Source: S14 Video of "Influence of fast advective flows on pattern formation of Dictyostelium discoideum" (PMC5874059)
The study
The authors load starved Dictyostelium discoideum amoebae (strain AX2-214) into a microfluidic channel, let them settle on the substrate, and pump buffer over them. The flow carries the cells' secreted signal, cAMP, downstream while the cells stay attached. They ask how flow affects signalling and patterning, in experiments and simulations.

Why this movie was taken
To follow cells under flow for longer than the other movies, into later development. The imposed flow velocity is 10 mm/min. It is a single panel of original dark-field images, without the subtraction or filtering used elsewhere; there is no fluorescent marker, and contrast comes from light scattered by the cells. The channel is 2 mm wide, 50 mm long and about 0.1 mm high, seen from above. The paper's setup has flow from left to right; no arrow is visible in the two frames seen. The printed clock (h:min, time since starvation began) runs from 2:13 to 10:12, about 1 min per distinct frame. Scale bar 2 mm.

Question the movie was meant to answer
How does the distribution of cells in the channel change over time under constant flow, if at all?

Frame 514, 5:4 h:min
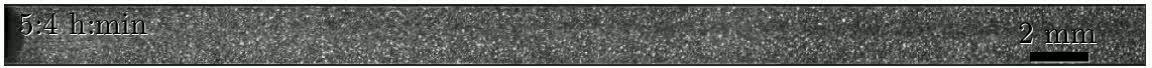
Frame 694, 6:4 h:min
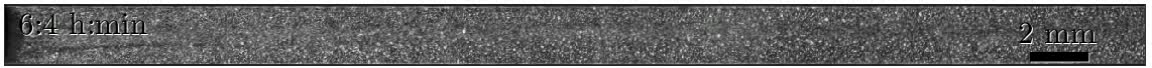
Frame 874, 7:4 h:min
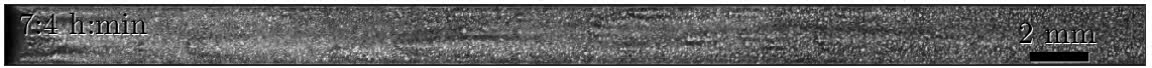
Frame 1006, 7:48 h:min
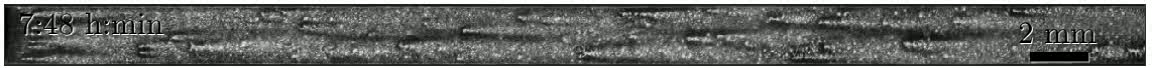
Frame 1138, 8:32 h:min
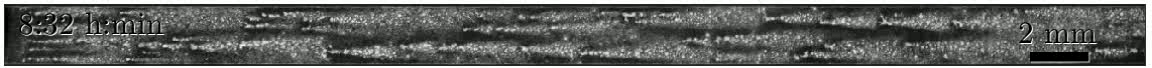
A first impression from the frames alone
A single bright grain marks a future pacemaker and strand head nearly an hour before the strand forms. Seen: in the sampled frames an unusually bright, stationary grain stands out by about 6:04, stays at the same place at 6:33, 6:47 and 7:00 through many passing waves, and then sits exactly at the upstream tip of one of the clearest comet strands from 7:28 on. The earlier notes place a new local wave source near 16 mm at about 6:50-7:00 but do not link it to a pre-existing object. Inference: a small pre-formed clump, held still under flow, may escape control by the inlet waves and become the organising centre. If this holds for other heads, the late pattern is seeded by early inhomogeneities rather than arising from an instability of an even lawn. Alternative: a dust particle or chance alignment, or an obstacle that creates a sheltered wake where cAMP collects.

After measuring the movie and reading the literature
One bright clump marks a later stream head
In one channel of starving amoebae under flow, the three most conspicuous bright spots all lay where cell streams later had their upstream tips, but most of the 25 strongest stream tips had no such clear forerunner and the spots are not proven to be cells or signal sources.

Starved amoebae under fast flow end up in comet-like streams, each with a head at its upstream tip. The first reader proposed that a bright grain marked one head in advance and became a pacemaker.

What this movie cannot test comes first: whether the grain is a clump of cells, whether it emits cAMP, and whether an inert obstacle would do the same.

The grain is real. It is about 0.1 mm across, 15.8 mm along the channel. Nothing distinct is there at 2:13-3:30. A spot appears at about 3:45, fades, returns from about 4:50 and is the most conspicuous in the channel at about 6:03. The head, detected independently, lies one pixel away. The lead is more than two hours, longer than claimed.

Is it a pacemaker? Early waves pass it unbroken. A break in the wave pattern develops beside it from about 6:43-6:49, and the strip downstream later beats at about 6 min. But at onset 22% of sites in the channel have an equal or deeper break; the grain's becomes exceptional (deepest 1%) only at 7:29-7:46, when the strand already exists. So the place agrees, while the claim that the local waves start specifically there is suggestive.

Does it generalise? For the extremes: 3 of 3 most prominent grains lie at later heads, with p of 0.003 or less even when the detector ignores head pixels, though this was tested after seeing the first. As a set they have deeper wave breaks than random in two of four windows (p=0.02, 0.03; otherwise 0.08). Beyond roughly the ten brightest spots the link disappears. Only 10 of 25 heads fall in the top 5% of earlier brightness and 3 of 25 in the top 1%, and heads do not significantly exceed late-bright non-head spots. The claim that early grains seed the late pattern as a whole fails.

What is the grain? Gradual growth, fading and return, and late deformation suggest cells; bright-field movie S15 shows clumps from the start, and by eye one becomes a stream hub. Against this, its excess light does not oscillate with the waves, so debris is not excluded.

The paper describes stream 'centers', calls density variation during the waves insignificant and does not trace a centre backward. A simulation paper has centres arising at higher density without flow. This is a new case of a known kind: three grains in one experiment. Higher magnification and inert beads would decide it.

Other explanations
1. Debris or obstacle with a sheltered wake: about 22%. For: weak oscillation, fixed position. Against: gradual brightening, early fading and return, late deformation and shift.
2. Marker, not cause: the clump forms where cells are denser or more advanced, and that patch is the source: about 20%. Not separable in this movie.
3. Chance alignment or persistence of bright spots: about 8% for this grain, given 3 of 3 (tested after seeing the first grain). For heads in general it is a live explanation, as the matched control was not significant.
4. Image artefact: unlikely; no fixed spot at 2:13-3:30 and no repeated frames among those decoded.
The strong form, that most late streams are seeded by early grains, is not supported: 10/25 heads in the top 5%, 3/25 in the top 1%. Phase-break sites overall show no consistent early brightness (p 0.02-0.90).

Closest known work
PMC5874059 (source, opened): same movie; stream centres described, origin not traced.
PMC6408547 (opened, passages; nearest outside paper): simulations without imposed flow in which stable wave centres arise at higher local cell density; same idea, but modelled and about density below a monolayer. It also notes that dust or scratches seed targets in other oscillatory media.
PMC2699541 (abstract only): developmental-path model of where spirals arise; no flow.
PMC4938087, PMC5396852 (abstracts only): wave self-organisation and collective signalling; no origin of centres under flow.
Left as new: one experiment in which three prominent early grains under fast flow coincide with later stream heads.

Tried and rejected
Early brightness of all heads against random positions looked strong (p<0.001), but the detector favours bright spots; with head pixels ignored p was 0.008-0.04, and against late-bright non-head spots 0.09-0.23. Phase breaks overall: no consistent early brightness. Breaks at the top 10 grains: p 0.01-0.18 across four windows; positive control, heads themselves have deeper breaks than random (p<0.001 from frame 850, p=0.02 at 808-850), so the test can find a case. Wave rhythm in the grain's light did not settle cells versus debris. S15 clumps were not tracked automatically because they move and merge.

